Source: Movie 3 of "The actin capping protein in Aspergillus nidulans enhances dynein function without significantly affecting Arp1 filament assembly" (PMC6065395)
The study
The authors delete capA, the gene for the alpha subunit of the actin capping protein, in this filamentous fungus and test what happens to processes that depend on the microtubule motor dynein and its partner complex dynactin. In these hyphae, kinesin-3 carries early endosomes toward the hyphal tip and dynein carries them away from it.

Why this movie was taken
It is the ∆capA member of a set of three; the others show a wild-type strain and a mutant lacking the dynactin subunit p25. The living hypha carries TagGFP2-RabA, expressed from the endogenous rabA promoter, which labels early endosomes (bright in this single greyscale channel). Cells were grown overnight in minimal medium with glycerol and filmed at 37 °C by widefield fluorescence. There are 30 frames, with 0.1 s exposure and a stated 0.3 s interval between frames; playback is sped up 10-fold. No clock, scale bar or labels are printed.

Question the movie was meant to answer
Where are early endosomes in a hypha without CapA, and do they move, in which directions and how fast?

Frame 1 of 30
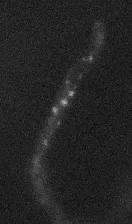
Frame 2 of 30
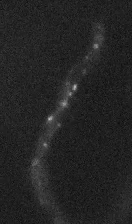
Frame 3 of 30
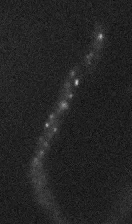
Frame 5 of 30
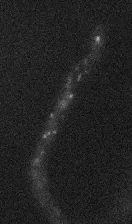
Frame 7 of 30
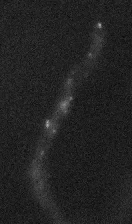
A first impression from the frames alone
A waypoint on one side wall where successive early endosomes slow or stop, reached twice by nearly the same path. Seen: an endosome first becomes clear on this wall in frame 19, steps rearward and almost stops beside the middle signal in frames 20-21. In frame 27 another appears at practically the same starting place, moves rearward to nearly the same stop by frame 29 and is still there in frame 30. One of the three bright endosomes of frame 1 lies near this site before running rearward, and the tipward runner passes close to it in frame 14. The endosome parked on the opposite wall barely shifts, so this is not drift. Inference: a fixed feature may interrupt dynein runs here, such as a microtubule end or overlap, a crossing, a tether or a crowded organelle. Notes 11 and 13 describe the two slowdowns separately and do not link them. Two visits could still be coincidence.

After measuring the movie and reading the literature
Two endosomes stop at one spot, perhaps chance
In one fungal hypha, two small vesicles seen a few seconds apart slowed at nearly the same point on one side of the cell, but vesicles there and in a normal cell share stopping places about as often, so a fixed stopping point is not shown.

Early endosomes in Aspergillus hyphae travel both ways along microtubules; this film shows one hypha without the capping protein subunit CapA. The first reader proposed a point on the side wall that interrupts successive rearward runs. The tests that would decide it, a microtubule label and minutes-long maps of pauses in many hyphae, cannot be made from these files, and the test that could be run does not favour it.

The observation itself holds, for 2 of 2 rearward endosomes that could be followed into the site. One appears in frame 19, advances 11 pixels, moves 1.3 pixels between frames 20 and 21, and leaves by 13 pixels. Another follows the wall from frame 27 and is still halted in frame 30. Corrected against a parked neighbour, the stops agree within about a pixel (0.14 um), but the starting places differ by 2.6 pixels. The site is dark between visits. A third, dimmer spot crept through in frames 10-12, its origin untraceable. The single tipward runner crossed without stopping, but it came from the other side.

Cause is untested, and chance is a good competitor. Seven pauses dropped at random on 35-57 pixels of wall produce a pair at least this close in a third to a half of trials and a triple within two pixels in 10-24%. Bunching of all pauses occurs in 4-17%, but that cut-off was chosen after seeing the data, and on shorter stretches the figure is 27-65%. Taken alone and unsearched, two stops within a pixel would occur in 3-6%.

The strongest evidence against comes from wild type. The same automatic test found 11 matched pairs from 26 slow episodes on this wall and 11 from 23 on a wild-type wall. With stricter spots it was 6 from 16 and 2 from 13, and the matched pairs listed for the mutant do not include the proposed site: its two stops, without drift correction, are 1.6 pixels apart, just outside the cut-off. So shared stopping places are not shown to be special to this site or to the mutant. The p25 deletion has too little movement to test. Vesicle identity is also inferred, as steps are as long as the gaps between spots.

The paper measures frequency and speed within about 7 um of the tip and does not report pause positions; this site is about 12 um back by my scale. The nearest result I opened is in worm axons, where vesicles repeatedly pause at places taken to be microtubule ends, with at least five pauses each. A fungal review describes pausing and track hopping, without fixed places in the passages read.

I favour ordinary stop-and-go motion (about 68%), leaving a fixed feature at about 20%. It is a weak lead for a longer recording.

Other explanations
(1) A fixed local feature that interrupts runs (microtubule end or overlap, crossing, tether, crowding by the bright middle structure): about 20%. For: 2 of 2 traceable rearward arrivals slowed, plus a third slow spot, with the site empty between; pauses bunch in about three places (four or more of six gaps under 2.7 px by chance in 4-17% on 35-57 px of wall). Against: that gap cut-off was chosen after seeing the data, and on 20-30 px the chance is 27-65%; wild type gives similar coincidences; no microtubule marker. The one passing runner went the other way, so it does not exclude a minus-end-directed obstacle. (2) Identity swaps, or endosomes rising into focus, make different vesicles look like one that runs and stops: about 10%. For: wide-field film, steps of 8-13 px, no traceable left-wall precursor in f18 or f26, and a second spot at (119.1, 53.9) in f21. Against: orderly positions and similar brightness (28-36; 31-44). (3) Drift, static blinking object or repeated frames: under 2%; reference SD 0.9 px, dark between visits, all successive frames differ. (4) A capA-specific effect: not supported, since wild type does the same.

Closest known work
Nearest opened: PMC7873188 (passages): synaptic vesicle precursors in C. elegans axons repeatedly pause at the same positions, taken as microtubule ends; some pause and some traverse. Same: repeated pause positions. Differs: neurons, other cargo, and it required at least 10 traverses and 5 pauses per site, against 2 traceable arrivals here. Left as new, if real: such places for early endosomes in a hypha. PMC4148197 (passages): fungal review; early endosomes pause before dynein rebinding and hop between microtubules in antipolar bundles; no fixed pause positions in the passages read. PMC9882315 (passages): A. nidulans hitchhiking; nothing on repeated pause sites in the passages read. Not opened (search listing only): PMC5482975, cytoskeleton architecture pauses vesicles by size; PMC8316374, ER tethers restrict endolysosomes; PMC10662051, runs, pauses and reversals from opposing motors without regulators.

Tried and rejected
Drift as the cause of the match (rejected). A continuously visible static spot (rejected). Duplicate or spliced frames (none; frame 13 is only brighter). An identical starting place (not upheld after drift correction). A mutant-only effect (not upheld: 11 pairs from 26 episodes against 11 from 23 in wild type at 6 SD). A strict wild-type repeat at y about 121: one endosome parked in f1-5, another present from f21, but 3-5 px apart sideways, so only rough. Whole-image registration was unreliable (offsets to 7 px), so a local parked spot was used. The WT comparison in a check is not drift-corrected and also counts slow creeping spots. My first placement test used seven episodes on a short stretch; the automatic list on the whole wall finds 16-26, which makes chance matches easier.

